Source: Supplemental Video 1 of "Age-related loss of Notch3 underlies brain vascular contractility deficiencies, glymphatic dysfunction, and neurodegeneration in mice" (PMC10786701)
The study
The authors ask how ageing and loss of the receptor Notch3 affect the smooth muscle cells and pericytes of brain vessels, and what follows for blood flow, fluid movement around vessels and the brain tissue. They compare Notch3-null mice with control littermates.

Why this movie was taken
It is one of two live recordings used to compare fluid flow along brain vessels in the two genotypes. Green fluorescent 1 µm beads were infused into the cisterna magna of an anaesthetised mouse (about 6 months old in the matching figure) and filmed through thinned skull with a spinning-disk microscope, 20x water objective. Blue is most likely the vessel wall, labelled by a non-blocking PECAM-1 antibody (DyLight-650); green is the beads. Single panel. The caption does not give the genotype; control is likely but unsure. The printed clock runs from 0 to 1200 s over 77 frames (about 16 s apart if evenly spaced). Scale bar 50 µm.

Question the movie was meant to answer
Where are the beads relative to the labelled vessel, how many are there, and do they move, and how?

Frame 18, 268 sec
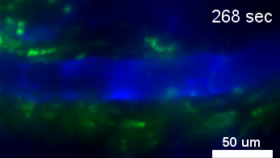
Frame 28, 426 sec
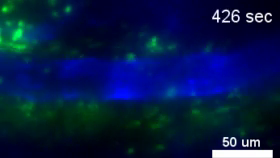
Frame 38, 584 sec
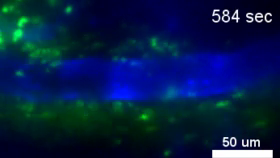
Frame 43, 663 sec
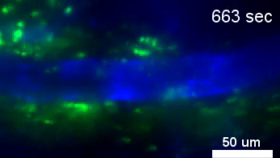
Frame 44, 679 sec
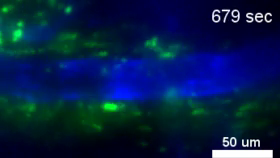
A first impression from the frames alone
Beads slow, spread outward and speed up again in what may be one fixed place, suggesting a local widening of the fluid space. Seen: three separate lower-flank groups slow in about the same stretch. One shortens its steps from about 35 to 11 µm by 205 s. The bright clump falls from about 40 to 5 µm per step between 663 and 726 s, then regains 30-40 µm per step by 821 s after leaving the stretch. The last group slows at 1153-1169 s, then speeds up by 1200 s. Upper-flank beads kept their pace while the clump slowed. Beads also edge away from the wall in this stretch. Known: at constant flux, a wider cross-section gives slower, diverging flow. Inference: the space may widen here and narrow downstream, or gain fluid crossing from the other flank. The notes treated each slowdown as a separate event; a fixed map of the space would explain all three and the failure of wall distance to predict speed. Identities across 16 s gaps are uncertain and only three groups are followed.

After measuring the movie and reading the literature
Tracer beads slow at one fixed vessel stretch
In one recording, beads in the fluid beside a mouse brain artery usually slow two- to threefold and spread outward along the same roughly 50-60 µm stretch, then move faster again, which may mean the fluid channel is wider there, although its depth was never imaged.

What could not be tested comes first: the channel's depth was never imaged, so its cross-section is unknown, and everything below is one flank of one vessel in one movie.

Cerebrospinal fluid runs in channels beside arteries on the brain surface, and this movie follows 1 µm beads carried in it. The first reader saw three bead groups slow in about the same stretch. That is correct: 3 of 3 slow there, although only the bright clump is followed securely from fast to slow to fast (43 to 4 to 35 µm per frame). Looking beyond those groups, 36 of 59 linked movements in the stretch are slower than 15 µm per frame, against 1 of 11 upstream and 0 of 15 downstream. A map that needs no bead identities shows the same trough, 10-12 µm between about 30-40 upstream and 19-24 downstream. It is present in all three thirds of the movie and all three distance bands. The slow place is therefore fixed in space rather than a moment in time.

Several measurements temper this. Nine of 59 links in the stretch are fast; by eye they are probably wrong pairings, but the pooled method can miss fast beads there. Upstream speed has wide error because beads are sparse, hazy and later stuck. Inner beads slow only about twofold, and the outermost are slowest.

A locally larger channel is the best explanation. Beads occupy twice the width on entering, turn outward and become denser. Density times speed is roughly conserved at three of four detection thresholds, but not at the strictest. Against a simple wide-then-narrow channel, the outer spread has not shrunk just downstream, where beads already speed up; only the middle half of beads draws in. Slow outer layers, an obstructing side vessel or depth effects may contribute. Faint small vessels lie where beads speed up, but their role is untested, as is fluid crossing from the other side.

The paper does not report this. Figure 9 gives one mean speed per animal from three particles per recording, near 50 µm/s, far above what the printed clock implies, so only relative speeds are used here. The second movie cannot test it.

The nearest work already maps spatially varying perivascular flow with slow regions in bifurcations, and channel area is known to vary. What remains is a single example of a slow stretch along a vessel's side, useful mainly as a caution that bead speed may depend on where it is sampled.

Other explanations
1. Drift into slow outer or wall layers. For: outermost beads are slowest (21 of 27 below 15 µm) and inner beads slow only about twofold. Against: pooled displacement is low in all 3 distance bands, including next to the artery. 15% as main cause, and a likely contributor.
2. Side branch or crossing vessel obstructing or drawing flow without a larger space. For: coincident blue vessels. Not separable here. 10%.
3. Optical or depth selection, or flow tilted in depth. For: upstream is hazy and the stretch sharp; tilt would also preserve density times speed. Against: the same clump is followed fast, slow, fast; a threefold fall by tilt needs about 70 degrees over 50 µm, which should lose focus. 10%.
4. Slowing in time (aliased pulsation, isolated events). Against: slow in 3 of 3 thirds; streak lengths in stretch and downstream do not covary (-0.05). Under 5%.
5. Sticking. For: beads do stick elsewhere. Against: beads in the stretch keep moving. Under 5%.

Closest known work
Nearest: PMC6242982 (opened), bead tracking around mouse pial arteries: flow varies in space, is fast at channel centres and slow at walls and inside arterial bifurcations. Same kind of measurement. What is left as new is one example of a slow stretch along the side of an unbranched-looking segment, with speed regained; the passages read do not describe that.
PMC10351203 (opened): pial perivascular areas vary widely, but more between segments than along one, which is mildly against a large change over 50 µm; larger around bifurcations, anecdotally and citing Schain.
PMC10785473 (opened): constant-flux flow modelled through cross-sections that vary along the vessel; the physical expectation.
PMC7979157 (opened): same tracking method, parabolic-like profile, occasional crossing of beads from one side of the artery to the other.
PMC9259669 (opened): variable pial architecture and tracer entry; loosely related.

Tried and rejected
Streak length as independent speed: agrees downstream only; upstream haze corrupts it. Global time-locked slowing: not seen. Matching trough on the upper flank: pooled values are uneven (9-19 µm from x=50 to 170) and then slow to near zero at x about 230. While the clump slowed (frames 43-48) the upper flank gave 14-22 µm at most positions but 7 at x=125 and 4 at x=220, and in the second half it gave 9-12 at x=110-125 with weak correlation, so 'upper beads kept their pace' is only broadly right. Fast chains through the stretch: checked by eye, probably mislinks, not excluded. Flux constancy: holds within wide error at 3 of 4 thresholds. Repeat in movie 2: not demonstrable. Checks gave no output and were replaced by 13 and 29.

